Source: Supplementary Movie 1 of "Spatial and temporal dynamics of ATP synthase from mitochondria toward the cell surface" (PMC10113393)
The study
The authors use proteomics, gene expression data and live imaging of human cancer cell lines to study where ATP synthase, an enzyme complex normally found in the mitochondrial inner membrane, is located in cells and how its location changes.

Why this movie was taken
It is field 1 of the basic live tracing, with no drug or gene silencing described. Live A549 human lung cancer cells express ATP5B (ATP synthase subunit β) fused to photoactivatable GFP (green), switched on with a 405 nm laser, so that already activated protein is followed rather than newly made protein. Red is CellMask, a plasma membrane dye; yellow is overlap of green and red. Single merged confocal view (63× objective, 2× zoom). The methods give one image every 0.4 s for 15 min, but no clock or scale bar is visible in the two frames seen, and the time span of this clip is not stated. A white arrowhead was added by the authors; its meaning in the movie is not explained.

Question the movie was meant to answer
How does the green signal behave over time in a live cell, and where is it relative to the red signal?

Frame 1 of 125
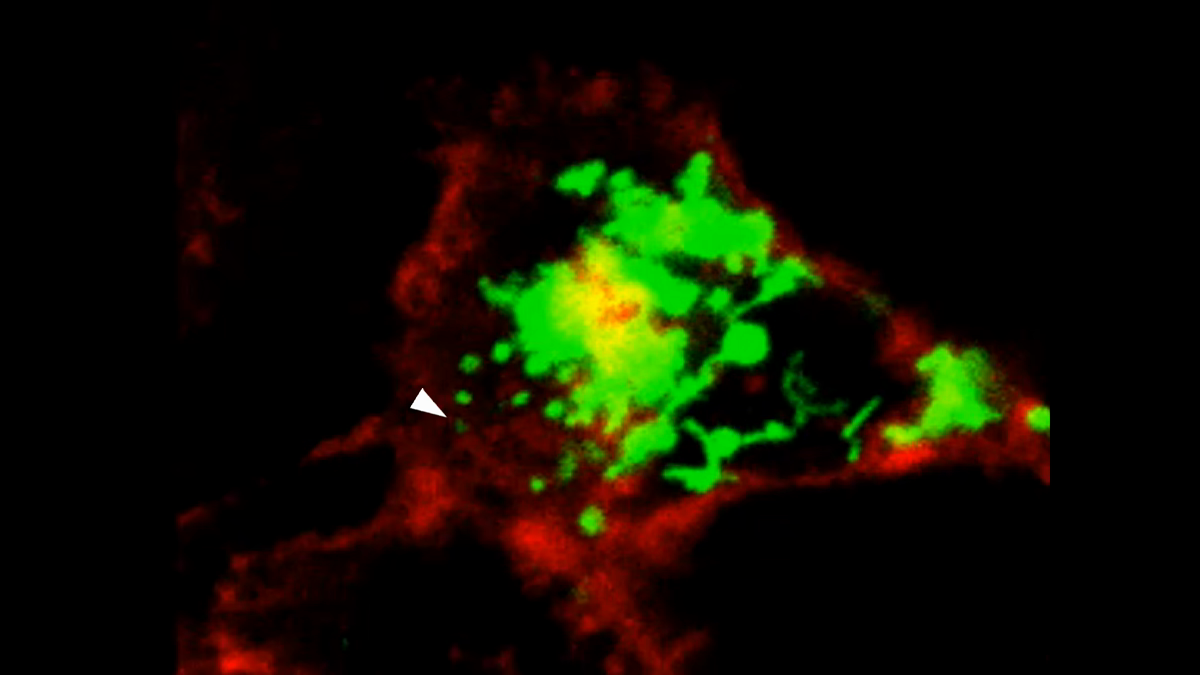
The A549 cell keeps most of its activated ATP5B in what are probably mitochondria: a dense central mass, with thin branching tubules and rounded bodies around it. ATP5B is the catalytic β subunit of ATP synthase. It is encoded in the nucleus, made in the cytosol, normally imported into mitochondria and built into the F1 head, where rotation driven by proton flow makes ATP. Other work has also found the enzyme on the surface of some cells, including tumour cells, but how it gets there is debated. Photoactivation marks an existing pool of ATP5B, so the movie can test whether that protein stays put or travels toward the plasma membrane, and whether it moves inside mitochondria or apart from them.

At the start, several small ATP5B bodies lie apart from the mass, in the cytoplasm toward the cell edge, and the arrowhead points to a faint one. They could be mitochondrial fragments, vesicles, or tubules cut across by the optical section. CellMask outlines the cell margin, but its strongest overlap with ATP5B is deep in the central mass. That probably reflects internalised dye or membrane above or below the organelles, so it does not show ATP5B at the surface. A smaller ATP5B cluster sits close to the membrane in the narrow extension. One frame cannot show movement.

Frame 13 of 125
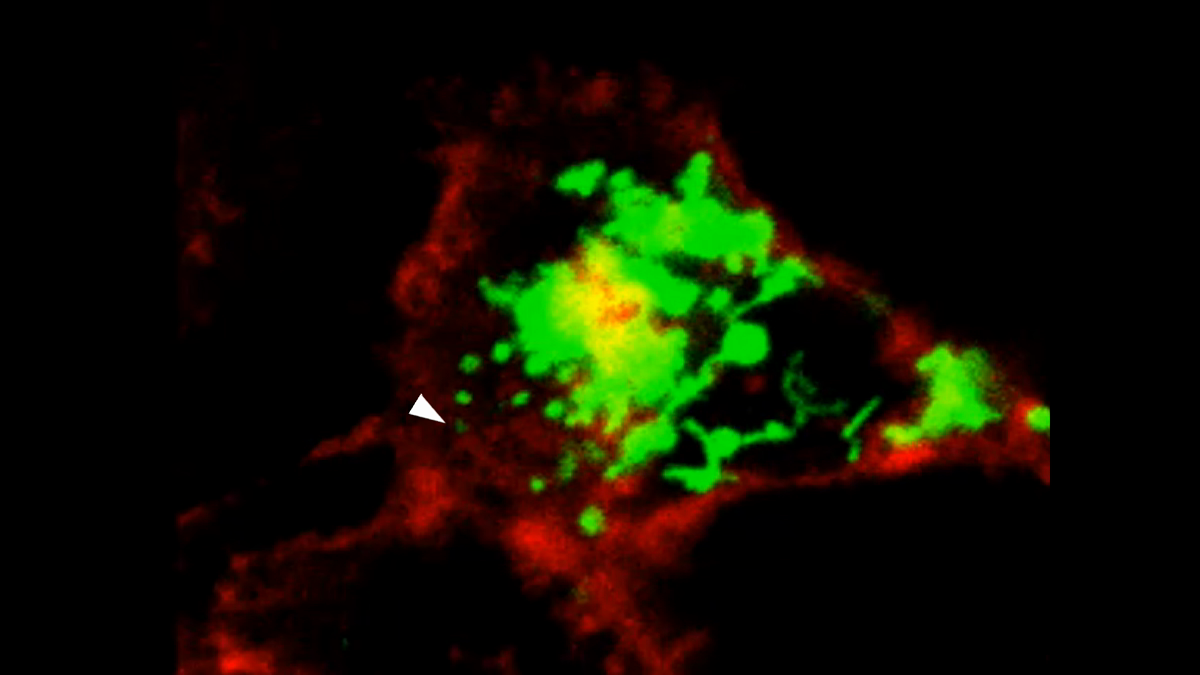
The ATP5B pool shows no detectable change in this interval. The central mass, the branching tubules, the cluster in the narrow extension and the small separate bodies near the cell edge keep the same shapes and positions, and CellMask marks the same margin. The faint ATP5B body beside the arrowhead has not moved either; only the authors' drawn arrowhead shifts slightly, so that is not transport.

Even the fine grain of the signal looks the same, so these frames probably repeat one recorded image. If so, the stillness does not show that the bodies are anchored. Mitochondria in living cells usually jostle or slide along microtubules over seconds to minutes, but nothing here tests that. No ATP5B has visibly left the mass or reached the membrane, and whether the faint body is a mitochondrial fragment or a vesicle remains open.

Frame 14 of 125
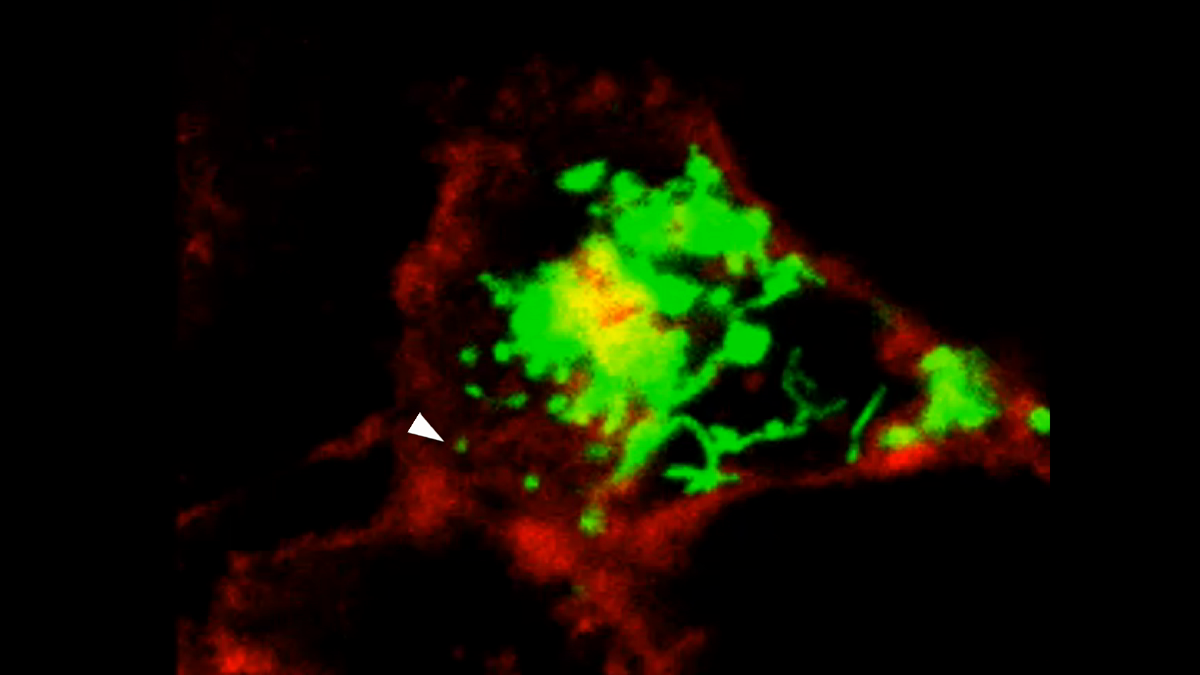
The cell now shows its first real movement. The small ATP5B body by the arrowhead has shifted by nearly two of its own widths, toward the CellMask-rich corner of the cell, and its peak signal has roughly doubled, while the margin and most of the central mass hold their place. Whole-cell drift therefore cannot explain it. This is probably carriage along the cytoskeleton or local jostling; the brightening may only mean it came into focus. It is still inside the cytoplasm and has not reached the membrane.

Its neighbours behave differently: one has become elongated and moved about a width toward the cell interior, with a faint strand toward the next body. The network also puts out new projections: a thin bud now tips the rounded lobe beside the side margin, a faint stalk reaches from the central mass toward the round body below it, and a curved tubule spans a former gap to the branching network. That suits mobile mitochondria that stretch, bud or fuse, though tubules moving into the optical section, or a loose body coming against the lobe, would look the same. This change supports the earlier reading that the preceding stillness was a repeated image.

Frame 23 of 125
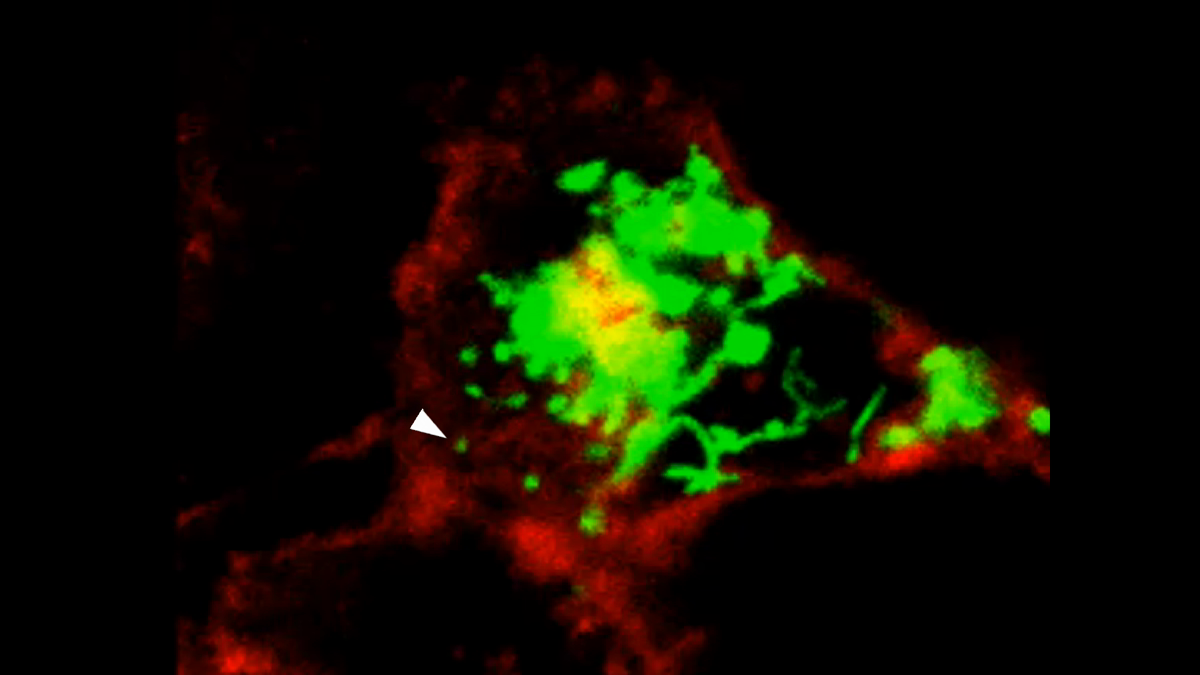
The ATP5B pool shows no visible change over this interval. The small body by the arrowhead stays where its last step left it, still in the cytoplasm short of the CellMask-marked margin. The faint strand between its neighbours and the curved tubule beside the central mass also persist unchanged.

As in the earlier still stretch, the fine grain of both signals repeats and only the drawn arrowhead creeps, so this is probably one recorded image held again. The hold therefore cannot show that the body paused or became tethered, or that the strand and tubule are stable connections. It also means the previous shift joined two separate snapshots with an unknown gap between them, so its apparent abruptness says nothing about speed. Motor-driven carriage and random jostling remain equally possible; only further displacement in the same direction in later images would favour directed transport.

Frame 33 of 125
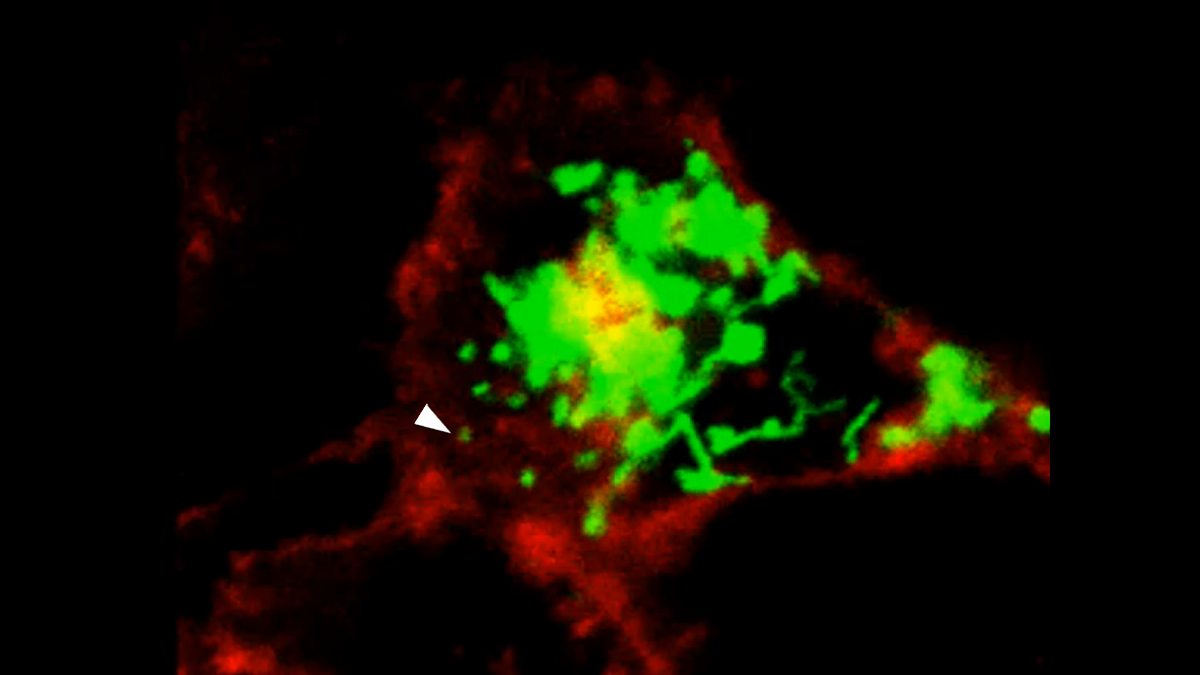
The ATP5B bodies are moving independently, and the one by the arrowhead has partly reversed, if it is the same body in each image. It now lies about one of its own widths back from its last position, away from the CellMask-rich corner, at much the same brightness, while the margin holds its place. A reversal weakens the case for steady delivery to the membrane. It fits jostling, or back-and-forth carriage by opposing microtubule motors, as known for mitochondria and vesicles in other cells; a different body entering the optical section could also look like this.

The faint strand between two neighbouring bodies is still there, so their link, if it is one, has outlasted a shift of one of them. The stalk below the central mass has strengthened, and the formerly round body there is now drawn out as its tip. This one is probably part of a mitochondrial tubule extending or coming into the optical section, rather than a free vesicle. The bud on the lobe beside the side margin now appears as a small separate body just beyond it, and the lobe itself has narrowed at its base, as in constriction before fission. The curved tubule has straightened into a sharp bend, and the rod near the narrow extension has kinked, probably as cytoskeletal forces pull on a flexible network. No ATP5B has clearly joined the surface.

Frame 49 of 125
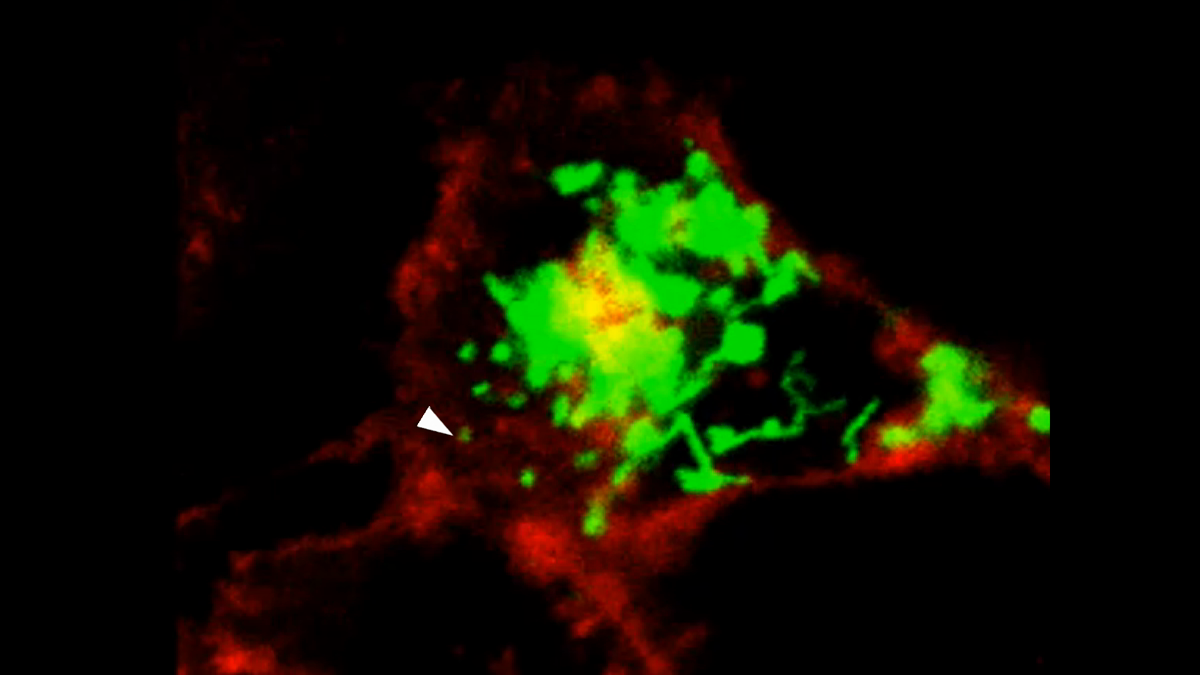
The ATP5B pool shows no visible change over this interval. The body by the arrowhead, the stalk below the central mass and the sharply bent tubule all keep their form and place, and CellMask marks the same margin. The fine grain of both signals repeats while only the drawn arrowhead shifts, so this is probably another held image and gives no evidence that the bodies have paused or become anchored.

Nor does the hold show that the small body beyond the lobe has finished separating, since one section cannot exclude a connection above or below it. So far, ATP5B bodies have changed position within the cytoplasm, but none has visibly joined the cell margin.

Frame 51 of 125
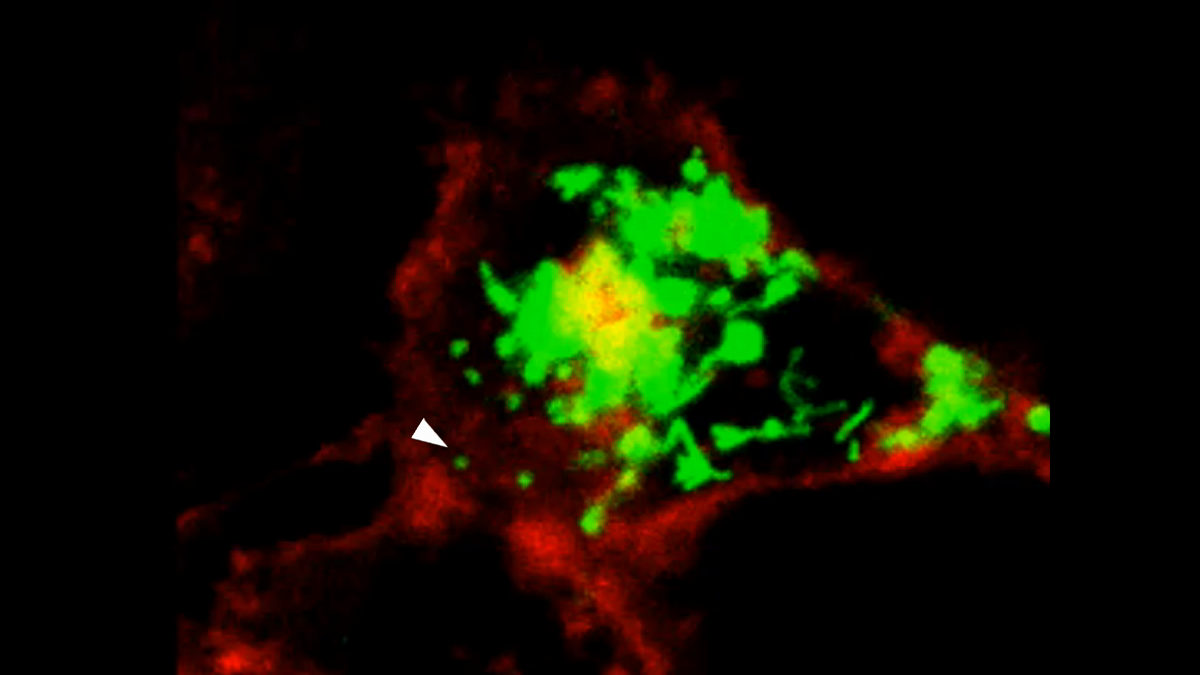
The ATP5B body by the arrowhead has moved about two and a half of its own widths toward the CellMask-rich corner, more than undoing its earlier retreat, if it is the same body. The nearest ATP5B body below and the cell margin barely move, so the cell as a whole is not drifting. Net progress after a reversal fits back-and-forth carriage by opposing motors with an outward bias, though random jostling could also give this. The body is still short of the densest CellMask signal, so its arrival at the surface is not shown.

The mitochondrial network is also remodelling. The strand between the two neighbouring bodies is lost as one of them moves off by about a width, so it was not a lasting link. The small body beyond the lobe near the side margin touches the lobe again, so its separation was incomplete, was reversed, or was only apparent in this section. One rounded body now touches the central mass, a tapered tubule on the mass reaches farther out, and the sharply bent tubule has shortened with a broader foot. The stalk below the mass has become patchy and the rod near the narrow extension now has a gap. These changes could be fission, or parts leaving the optical section; a single plane cannot distinguish them.

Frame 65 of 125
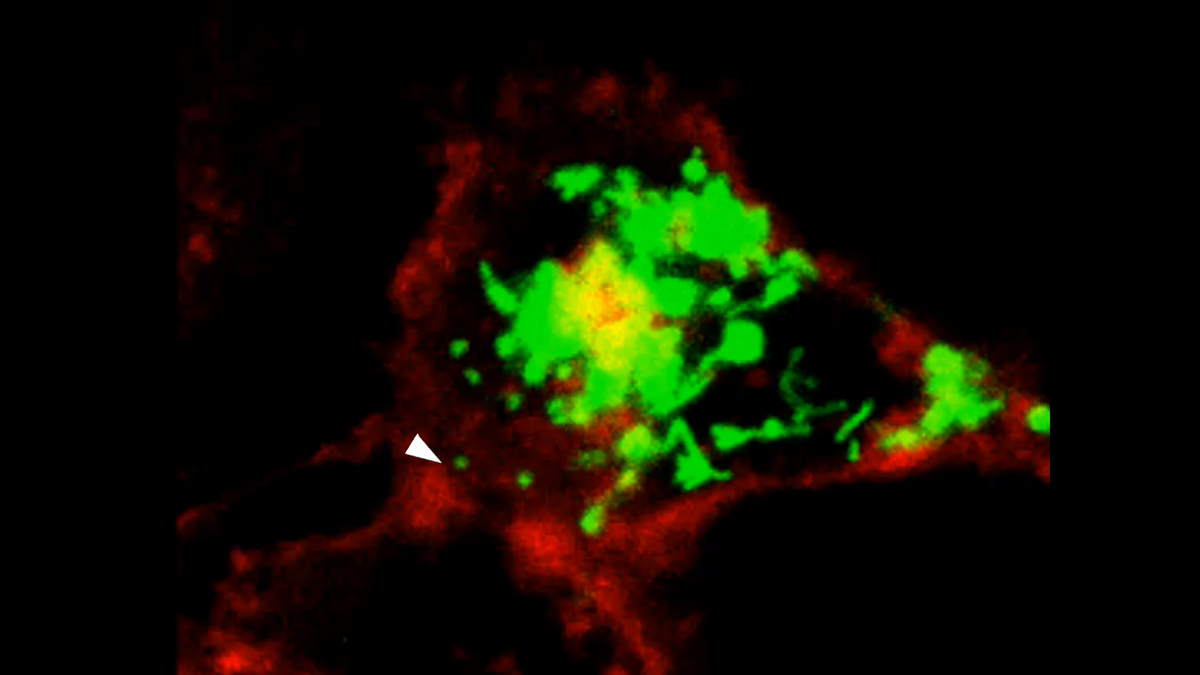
The ATP5B pool shows no visible change over this interval. The small body by the arrowhead stays where its last outward step left it, in the cytoplasm short of the CellMask-rich corner. The patchy stalk, the gapped rod near the narrow extension and the rounded body touching the central mass also persist unchanged. The fine grain of both signals repeats while only the drawn arrowhead moves, so this is probably another held image, and the stillness says nothing about docking at the cortex or about whether the gaps are completed fissions.

The evidence for movement is therefore still three displacements between four distinct images: outward, back, then outward again. That is too few to establish the outward bias I suggested, and a random walk could give the same sequence. Continued approach in the next distinct image, ending in overlap with the CellMask-marked margin, would favour delivery toward the membrane.

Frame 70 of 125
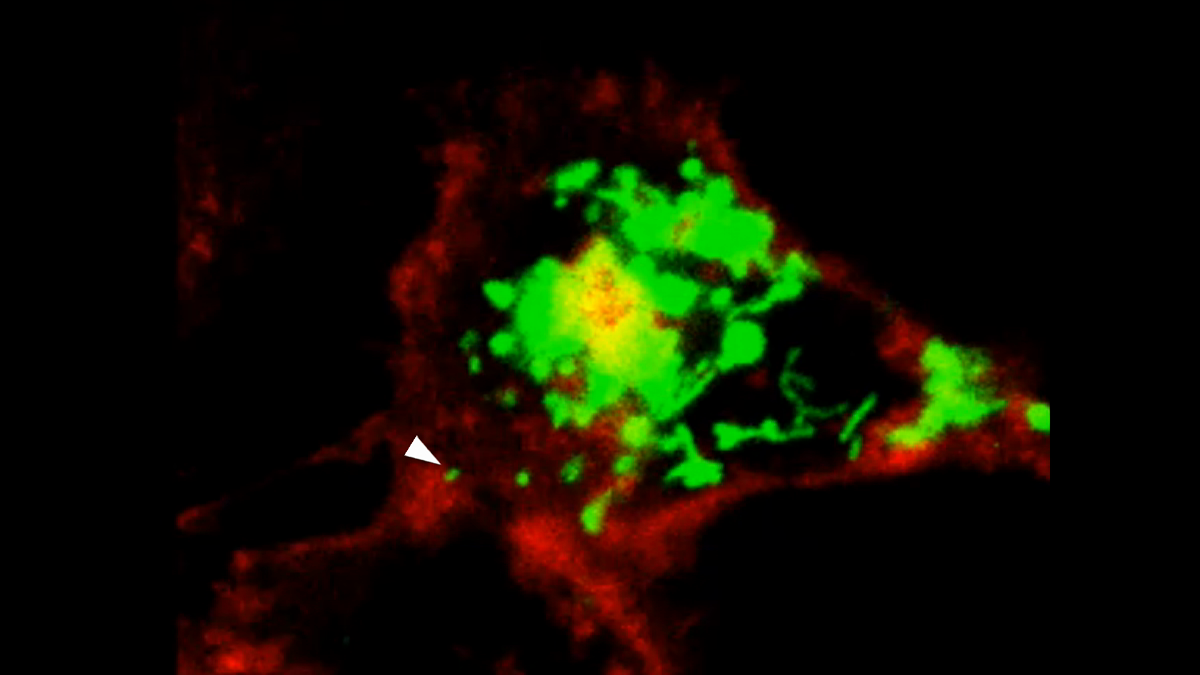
The ATP5B body by the arrowhead has continued outward by about one and a half of its own widths and brightened, so it now lies at the inner edge of the CellMask-rich corner. Its nearest ATP5B neighbour barely moves, and the margin largely holds, so cell drift does not explain the step. If this is one body throughout, its displacements are now outward, back, outward and outward again. That modestly favours cytoskeletal carriage with an outward bias over a random walk, but four steps cannot settle it. The corner is a broad patch of membrane dye, perhaps a thick or folded region, and the cell's outer boundary is still roughly four to five body widths away. The body remains distinct, and being near dense CellMask signal does not show fusion with, or insertion into, the plasma membrane.

Elsewhere, the tapered tubule on the central mass has become a compact, rounded body, probably by retracting or tilting out of the section. A hazy ATP5B patch below the mass has been replaced, about two widths nearer the same corner, by a compact body, so either the patch moved and sharpened or a second body came into view. The patchy stalk still bridges faintly from the mass to the round body below, so a completed division there is not shown.

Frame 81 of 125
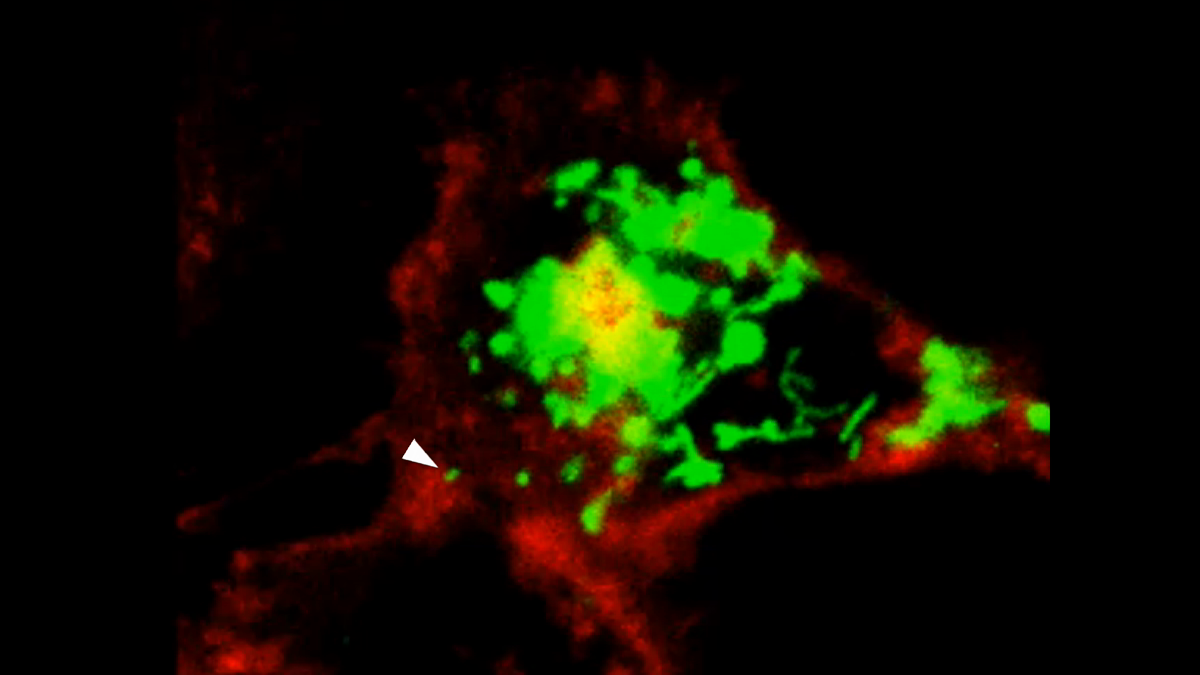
The ATP5B pool shows no visible change over this interval. The small body by the arrowhead stays at the inner edge of the CellMask-rich corner, and the faintly bridged stalk below the central mass and the compact, rounded body on it keep their forms. The fine grain of both signals repeats while only the drawn arrowhead moves, so this is probably another held image. It cannot show that the body has docked or been captured by cortical actin, nor whether the stalk is about to divide.

The body still looks like a discrete spot beside dense CellMask signal, with no spread of ATP5B along the margin. Fusion of a carrier with the plasma membrane might spread its protein sideways or leave a patch fixed to the margin; an organelle merely passing near the cortex could move away again. The next distinct image could help separate these.

